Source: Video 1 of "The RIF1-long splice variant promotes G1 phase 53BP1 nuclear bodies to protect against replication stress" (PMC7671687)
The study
The authors ask how the chromosome-maintenance protein RIF1 helps human cells survive replication stress, at which cell cycle stages it is needed, and whether its two splice isoforms differ. They built HCT116 cells in which both genomic copies of RIF1 carry an N-terminal degron plus the green fluorescent protein mClover (mAC-RIF1), under the endogenous promoter.

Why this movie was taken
It is part of the basic description of tagged RIF1 in living, unsynchronised cells; no drug treatment is stated. The cells also express mCherry-PCNA (PCNA is a DNA replication protein). Four panels, left to right: DNA (blue; the caption says DAPI, while the live-imaging methods name SiR-DNA), mCherry-PCNA (red), mAC-RIF1 (green), merge. The caption describes the cells as going from early to late S phase. DeltaVision microscope. Printed clock from 00:00:00 to 13:20:00, read as hours:minutes:seconds; the frame interval is not stated. Scale bar 7 µm.

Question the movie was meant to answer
Where is RIF1 in the nucleus during S phase, and does its pattern change over time?

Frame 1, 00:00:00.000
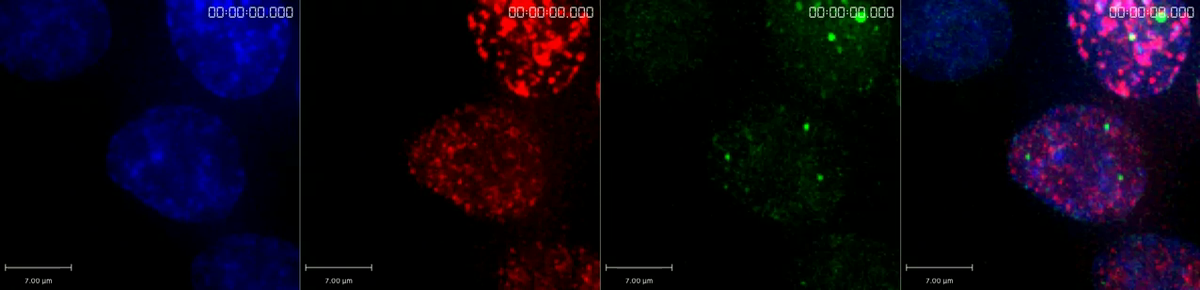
These HCT116 nuclei are copying their genomes, and the two tagged proteins report different sides of that job. PCNA is the sliding clamp that holds polymerases on DNA, so its foci mark clusters of active forks. From other work, RIF1 brings the phosphatase PP1 to chromatin, where it opposes the kinase DDK and delays origin firing in late-replicating domains; it also acts with 53BP1 at damaged DNA. Because mAC-RIF1 is made from its own promoter, its signal should reflect near-normal levels. The movie asks whether RIF1 moves as replication passes from early- to late-replicating chromatin.

The central cell is probably in early S phase: many small PCNA foci are spread through its nucleus, as expected when forks work in open, gene-rich chromatin. Its upper-right neighbour carries larger, brighter PCNA clusters, suggesting a later stage, although it may also express more mCherry-PCNA. The upper-left nucleus shows almost no PCNA, so it cannot be staged.

In the central nucleus RIF1 is faint and finely granular, plus three bright foci that show little PCNA overlap in the merge. These are therefore unlikely to be ordinary fork clusters; they might be 53BP1-type bodies around damage inherited from the previous cycle, but no damage marker is present to test that. The upper-right cell also carries bright RIF1 bodies, larger than these, over a diffuse pool; one overlaps PCNA, perhaps only by projection. Bright bodies therefore accompany both replication patterns.

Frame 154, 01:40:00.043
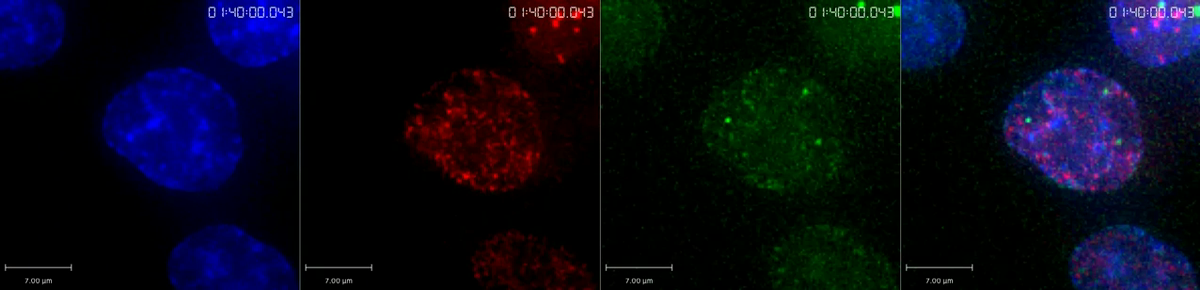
The upper-right cell is probably finishing S phase. Its crowded PCNA clusters thin to a few separate large foci over 100 minutes, while its nucleus stays in view, though partly cropped. This supports the late staging in the first note: clamps are unloaded as domains finish, leaving the last, probably heterochromatic, domains. A focal shift could exaggerate the loss.

The central nucleus still replicates at many small sites, now somewhat more distinct, with some along the nuclear rim. That could be early movement toward mid S, but there is no clear switch yet. Its three RIF1 foci keep roughly the same arrangement, only flickering in brightness, and remain mostly separate from PCNA. In other work, individual replication foci usually last about an hour or less, so this persistence strengthens the case for stable non-fork bodies, though not for damage specifically.

The diffuse RIF1 signal rises in every nucleus and in the background between cells, so it probably reflects image scaling, not RIF1 accumulation.

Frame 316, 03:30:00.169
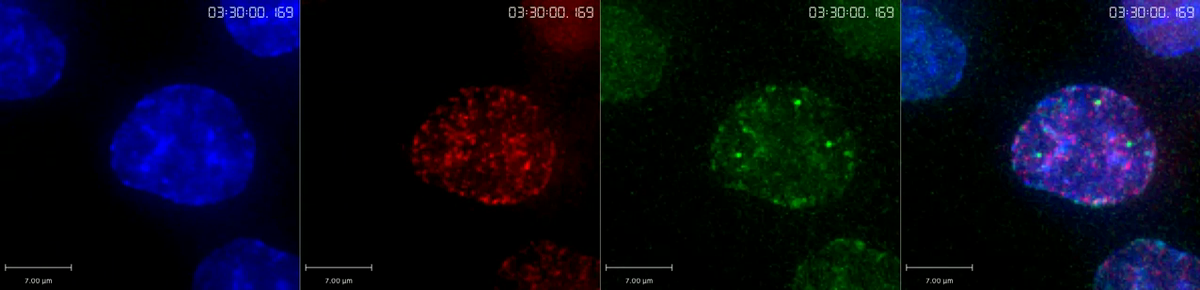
The upper-right cell has probably finished replicating and entered G2. Its last few large PCNA foci disappear by about 02:20, leaving diffuse nuclear PCNA, as expected once clamps are unloaded while the protein stays in the nucleus. Only a shrinking edge of this nucleus is in view, so foci elsewhere could be missed.

The central cell is still copying DNA at many small sites, but PCNA foci now line more of the rim and lie more often beside the DNA-dense interior patches than at the start. That fits a gradual approach to mid S, with no sharp switch.

RIF1 granules in this nucleus become clearer, especially at the rim and along dense chromatin, though unevenly from one time point to the next. In mouse stem cells RIF1 coats late-replicating domains that largely overlap lamina-associated chromatin (PMC4724237), so it may mark domains still waiting to fire. The granules follow dense DNA but show almost no local match to PCNA foci, so RIF1 and forks occupy largely separate chromatin at this stage. The three bright RIF1 bodies persist, now for 3.5 hours, which argues further against ordinary replication foci.

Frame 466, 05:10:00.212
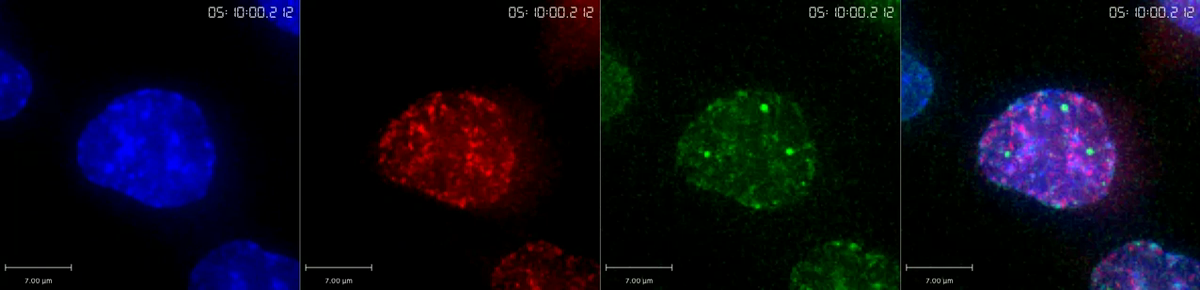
The central cell is probably moving into mid S phase. Its PCNA foci become coarser, and by the end more of them crowd along the DNA-dense interior patches and the nuclear rim, as expected when fork activity shifts from open to more compact chromatin. The change is gradual, and increased PCNA haze makes the foci harder to separate.

RIF1 does not follow PCNA into these clusters in any obvious way. It stays as a fine granular network with some rim granules, leaving open whether it leaves domains as they fire. The three bodies look brighter and rounder against it by the end, and keep their triangular arrangement as the nucleus drifts. Lasting over five hours while the PCNA pattern changes, they behave as structures independent of local replication.

Between about 04:10 and 05:00 a band of faint diffuse PCNA joins the upper-right nucleus to the central cell's flank, and by 05:10 it draws back from the flank. Since that nucleus keeps its own brighter PCNA, the band is probably cytoplasm of one or both cells. Its withdrawal could be the first sign of the upper-right cell rounding for mitosis, though most of that cell is out of view.

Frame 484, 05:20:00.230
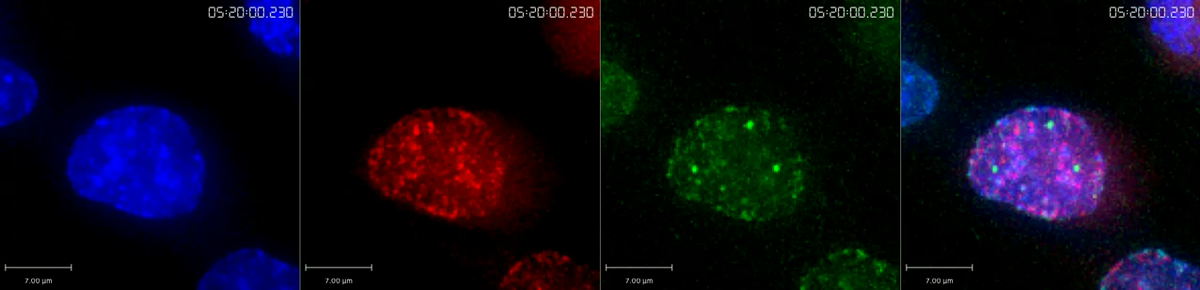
The upper-right cell is probably condensing its chromosomes for mitosis. The part of its DNA in view turns from smooth to coarsely clumped within ten minutes, while its PCNA forms a smooth, rounded zone that reaches beyond the DNA, and RIF1 shows only a weak haze there. Clumping fits prophase or shortly after, and follows from the G2 reading about three hours after its last replication foci were lost. The rounded PCNA zone suggests that the cell is rounding up, and perhaps that its nuclear envelope is already opening, but more of the nucleus has also moved into view, so a change of focal plane remains possible.

The central cell has not changed stage. Its nucleus moves almost 2 µm and tilts, which probably explains the altered PCNA foci, still numerous along the rim and interior. The move follows the withdrawal of the PCNA-bearing band between the two cells, so loss of contact with a rounding neighbour might have released it. RIF1 rim granules look a little clearer, within earlier fluctuation, and the three bodies travel with the nucleus in the same triangle, as expected if they are anchored to chromatin.

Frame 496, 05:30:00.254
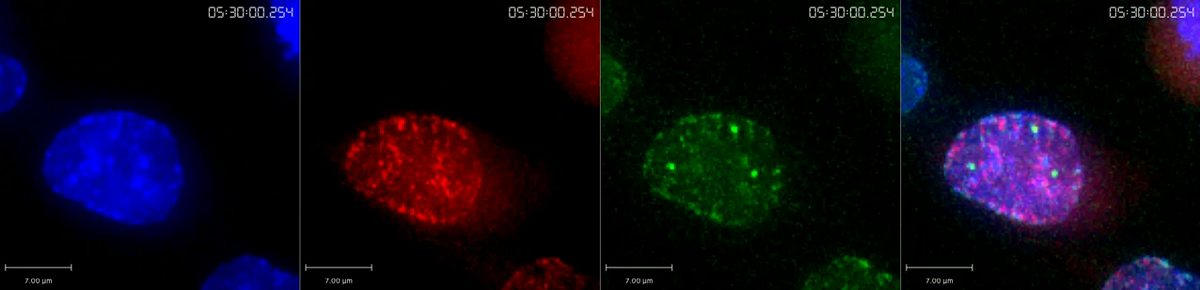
The upper-right cell has probably entered mitosis and lost its nuclear envelope. Diffuse PCNA now fills a wide, rounded zone well beyond the bright, compact DNA in view, and a weak RIF1 haze covers much the same area. PCNA is nuclear in interphase, so this spread, following the clumped DNA ten minutes ago, fits prophase giving way to prometaphase better than defocus alone. Only the edge of the cell is visible, so its exact stage stays open.

The central cell remains in S phase. Its nucleus moves another 2.4 µm, its largest ten-minute step so far, away from the mitotic cell. Movement this fast, beginning as the neighbour rounds up, suggests that lost contact helped to release it, although ordinary migration could also explain it. PCNA foci stand out along the rim, while those inside remain numerous. This fits mid S, although one time point during a shift cannot show a new stage. The three RIF1 bodies travel with the nucleus and nearly keep their triangle, while finer RIF1 granules still line the rim.

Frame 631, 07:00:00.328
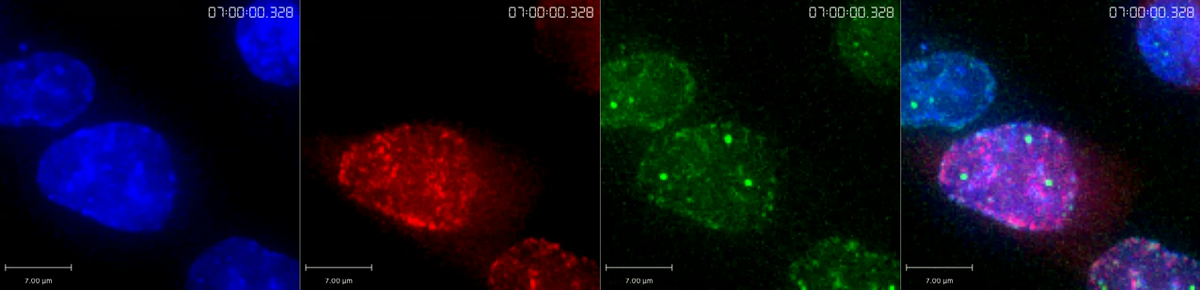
The upper-right cell has probably divided, leaving a daughter nucleus that is rebuilding as it enters G1. Its ragged, clumped DNA becomes a compact mass by 06:10, then a smooth-edged nucleus that enlarges and regains texture by 07:00, as expected when chromatin decondenses inside a new envelope. This strongly supports the mitosis call, although the sister lies out of view.

RIF1 is already concentrated at the compact DNA at 06:10, while PCNA lies mainly beside it in the cytoplasm and forms no foci. RIF1 therefore returns to chromatin before PCNA re-enters and before visible replication; a whole cell in the study's companion movie likewise regains chromatin RIF1 in anaphase. Bright RIF1 bodies appear as fast: one at 06:10, two by 06:20 and several by 07:00. That timing fits 53BP1 bodies, which in other work form in G1 after damage is carried through mitosis (PMC5751214), but 53BP1 is not labelled.

The central cell stays in S phase, with many rim and interior PCNA foci and no clear late pattern. Its PCNA haze now outlines the cytoplasm, though a scaling change may contribute. Its three RIF1 bodies persist at seven hours, and the upper-left nucleus, without detectable PCNA, also carries RIF1 bodies.

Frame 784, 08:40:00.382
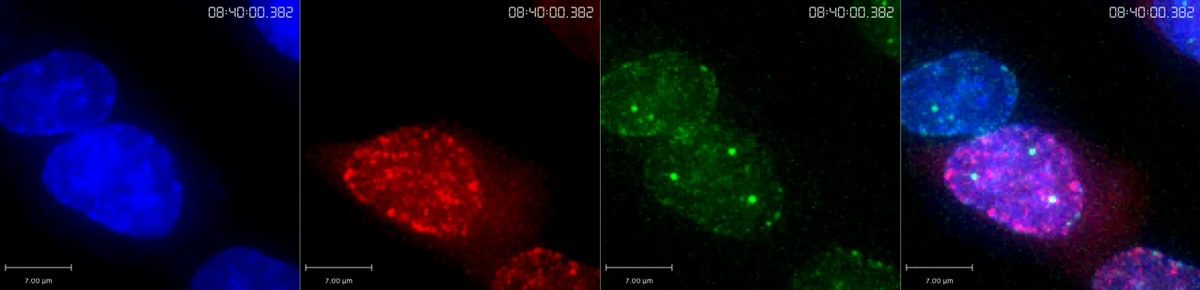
The central cell is probably moving from mid toward late S phase. Its many small PCNA foci give way to fewer, larger clusters, clearest at 08:00 and 08:40 and strongest along the rim, as expected when neighbouring origins fire together in compact, lamina-associated chromatin. Many interior foci remain, so late domains are not yet the only ones replicating; the hazier pattern at 08:20 is probably focus.

RIF1 does not build up in these clusters. Its rim granules become patchier by 08:20 to 08:40, while PCNA still occupies most of the rim. That order would fit RIF1 leaving domains as they replicate, but focus or bleaching could contribute. The three bodies instead gain RIF1 relative to the diffuse pool, so bleaching alone cannot explain both changes. In other work 53BP1 bodies mostly disappear in early to mid S (PMC5751214), so bodies that grow at this stage fit that identity poorly unless their damage stays unresolved. One overlaps PCNA at the end, perhaps only by projection.

The upper-left nucleus moves further into view, with two or more RIF1 bodies and no detectable PCNA; it may simply lack the reporter. The probable G1 daughter also keeps bright RIF1 bodies, without PCNA foci.

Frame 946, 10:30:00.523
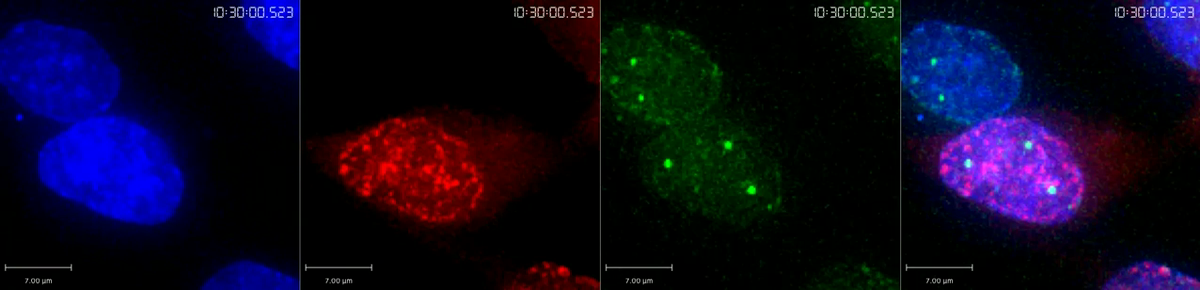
The central cell has probably settled into a mid-to-late S pattern. PCNA foci keep lining much of the nuclear rim through 10:30, and interior foci merge into coarse patches among the DNA-dense regions, as expected when forks work in lamina-associated and perhaps perinucleolar chromatin. The shift takes nearly two hours without a sharp switch, and some of the merging may be haze. The lower neighbour also shows fewer, larger PCNA clusters, though less of it remains in view.

RIF1 still does not gather at these replicating clusters. Its rim granules thin while PCNA still occupies the rim, leaving mainly a group at the end facing away from the upper-left nucleus. This could reflect release after replication, but also focus or bleaching. The three bodies do the opposite: they grow to about 0.9 µm and hold roughly twice as much RIF1, relative to the diffuse pool, as at three hours. They therefore recruit or retain RIF1 as S phase advances. The overlap of one with PCNA comes and goes, so it was probably projection and not lasting recruitment of forks.

The upper-left nucleus keeps two RIF1 bodies and rim granules without detectable PCNA. A tiny DNA-stained particle lies beside it again, as at 02:00 and 08:00 but on another side; such mobility suits debris at least as well as a micronucleus.

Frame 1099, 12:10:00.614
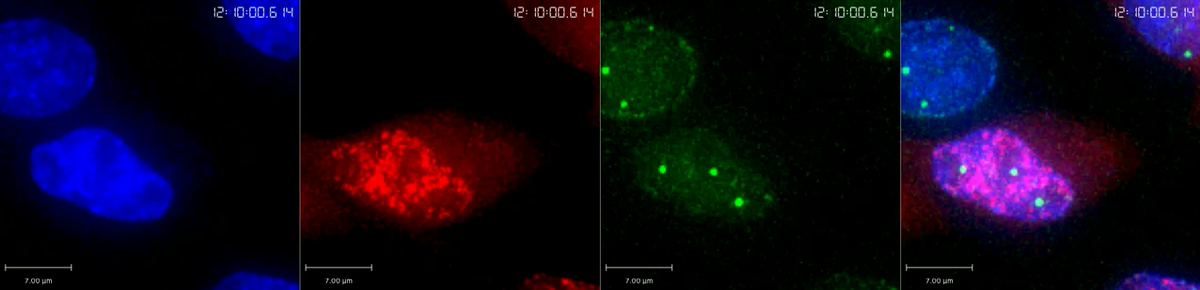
The central cell is probably still in mid-to-late S phase, its active forks now concentrated in compact interior chromatin. The near-continuous line of PCNA foci at the rim breaks up from about 11:20, and coarse PCNA clusters crowd the DNA-dense middle of the nucleus. The nucleus becomes indented and lobed over the same period, so its changed shape and focal plane may account for part of this. S phase averages 11.7 hours in this line by flow cytometry (PMC8951228), so twelve hours without finishing is only slightly long. Mild stress is possible but not needed to explain it.

RIF1 still does not gather with PCNA. Its rim granules are sparse by 12:10, compatible with release from replicated domains or bleaching. The three bodies persist, still enlarged, but their triangle flattens as the nucleus turns and deforms, as expected for structures embedded in chromatin.

The upper-left nucleus pulls away, keeping rim RIF1 and its bodies. The probable G1 daughter still carries RIF1 bodies, one large and one small, with diffuse PCNA, so such bodies need no visible replication; 53BP1 bodies characteristically form in G1, but no marker tests that here.

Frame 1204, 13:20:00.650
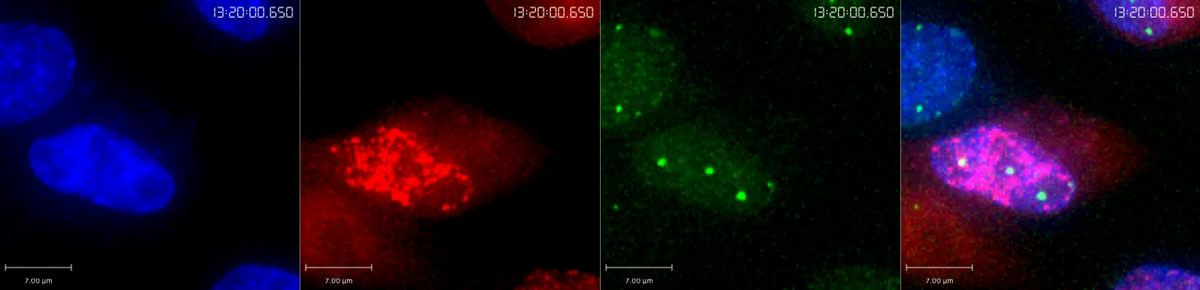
The central cell is still replicating when the movie ends, with a more convincing mid-to-late S pattern. Neighbouring PCNA foci merge gradually into coarse, branching clusters around the DNA-dense middle, while the end nearest the upper-left nucleus and much of the rim keep only scattered foci. This supports active forks concentrating in compact interior chromatin, and as the nucleus now barely moves, reshaping explains less of it. The few large foci of terminal S phase, and PCNA unloading, are not seen.

RIF1 stays diffuse, with one small rim spot and the same three bodies. The body nearest that end turns whiter in the merge only at 13:20, so lasting PCNA recruitment is unproven. Over 13 hours, RIF1's rim granules faded while its bodies enlarged and outlasted every PCNA pattern, so RIF1 does not simply track forks.

The probable G1 daughter keeps a bright RIF1 body and has no PCNA foci about seven hours after division. Its diffuse PCNA brightens toward the end, which could be PCNA building up before S phase, or more of the nucleus in focus. Diffuse PCNA without DNA, already at the edge by 12:10, spreads in beside the central cell, probably a neighbour's cytoplasm; mitosis cannot be judged.

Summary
PCNA clamps hold polymerases at active forks, so PCNA foci show where DNA is being copied. In other work, RIF1 brings the phosphatase PP1 to chromatin and delays origin firing in late-replicating domains. The central cell begins with many small, scattered PCNA foci, probably in early S. PCNA lines more of the rim from about 02:00, and the cell probably reaches mid S around 05:10, when foci become coarser. Rim foci last until about 11:00; by 13:20 PCNA crowds the DNA-dense middle, a mid-to-late S pattern. Terminal S is not seen. RIF1 stays mostly fine and diffuse, with rim granules clearest between about 02:00 and 07:00 and sparse at the end, while three bright bodies persist and enlarge. The upper-right cell starts with large PCNA clusters and RIF1 bodies, loses its PCNA foci by about 02:20, enters mitosis around 05:20 to 05:30 and has probably divided by 06:10. RIF1 is then on its compact DNA, and the probable G1 daughter soon carries several RIF1 bodies.

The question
The movie answers this partly. RIF1 is nuclear throughout S phase: a faint granular pool that favours dense chromatin, rim granules and a few bright bodies. It shows almost no local match to PCNA at first and only a weak one after PCNA moves into dense chromatin, so RIF1 does not simply follow active forks. The pattern does change: rim granules are clear at 05:30, patchy by 08:40 and nearly gone at 13:20, fading while PCNA still works along the rim. The bodies instead about double in RIF1, relative to the pool, between three and ten hours. The fading fits RIF1 marking late domains and leaving as they replicate, but bleaching, focus or nuclear reshaping could contribute. Only one cell is followed for long, display scaling changes, and neither the start nor the end of its S phase is captured.

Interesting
The three RIF1 bodies last over 13 hours, grow from about 0.6 to 0.9 µm and stay mostly apart from PCNA. They could be 53BP1-type bodies shielding inherited damage, but in other work those mostly disappear in early to mid S (PMC5751214). I am sure of their persistence, fairly sure of their growth because display clipping affects size, and unsure of their identity. Tagging 53BP1 in these cells, and testing whether mild aphidicolin in the previous cycle makes more bodies, would check this.

RIF1 is on the dividing cell's DNA by 06:10, while PCNA is still mainly in the cytoplasm, and several bodies form there within an hour. RIF1 probably reloads at mitotic exit, ahead of replication; the cell is cropped, but the study's companion movie shows a whole cell regaining RIF1 in anaphase. Degrading RIF1 just then would test its effect on later replication timing and on the bodies.

The central cell replicates for over 13 hours without finishing, and its nucleus becomes lobed late. S phase averages 11.7 hours in this line (PMC8951228), so this is slow but not clearly abnormal. If SiR-DNA was the stain, it could contribute, since it causes DNA damage responses and delays mitotic entry in cultured cells (PMC5962532). Filming with less dye and light, timing S phase in many cells and staining for γH2AX would test it.

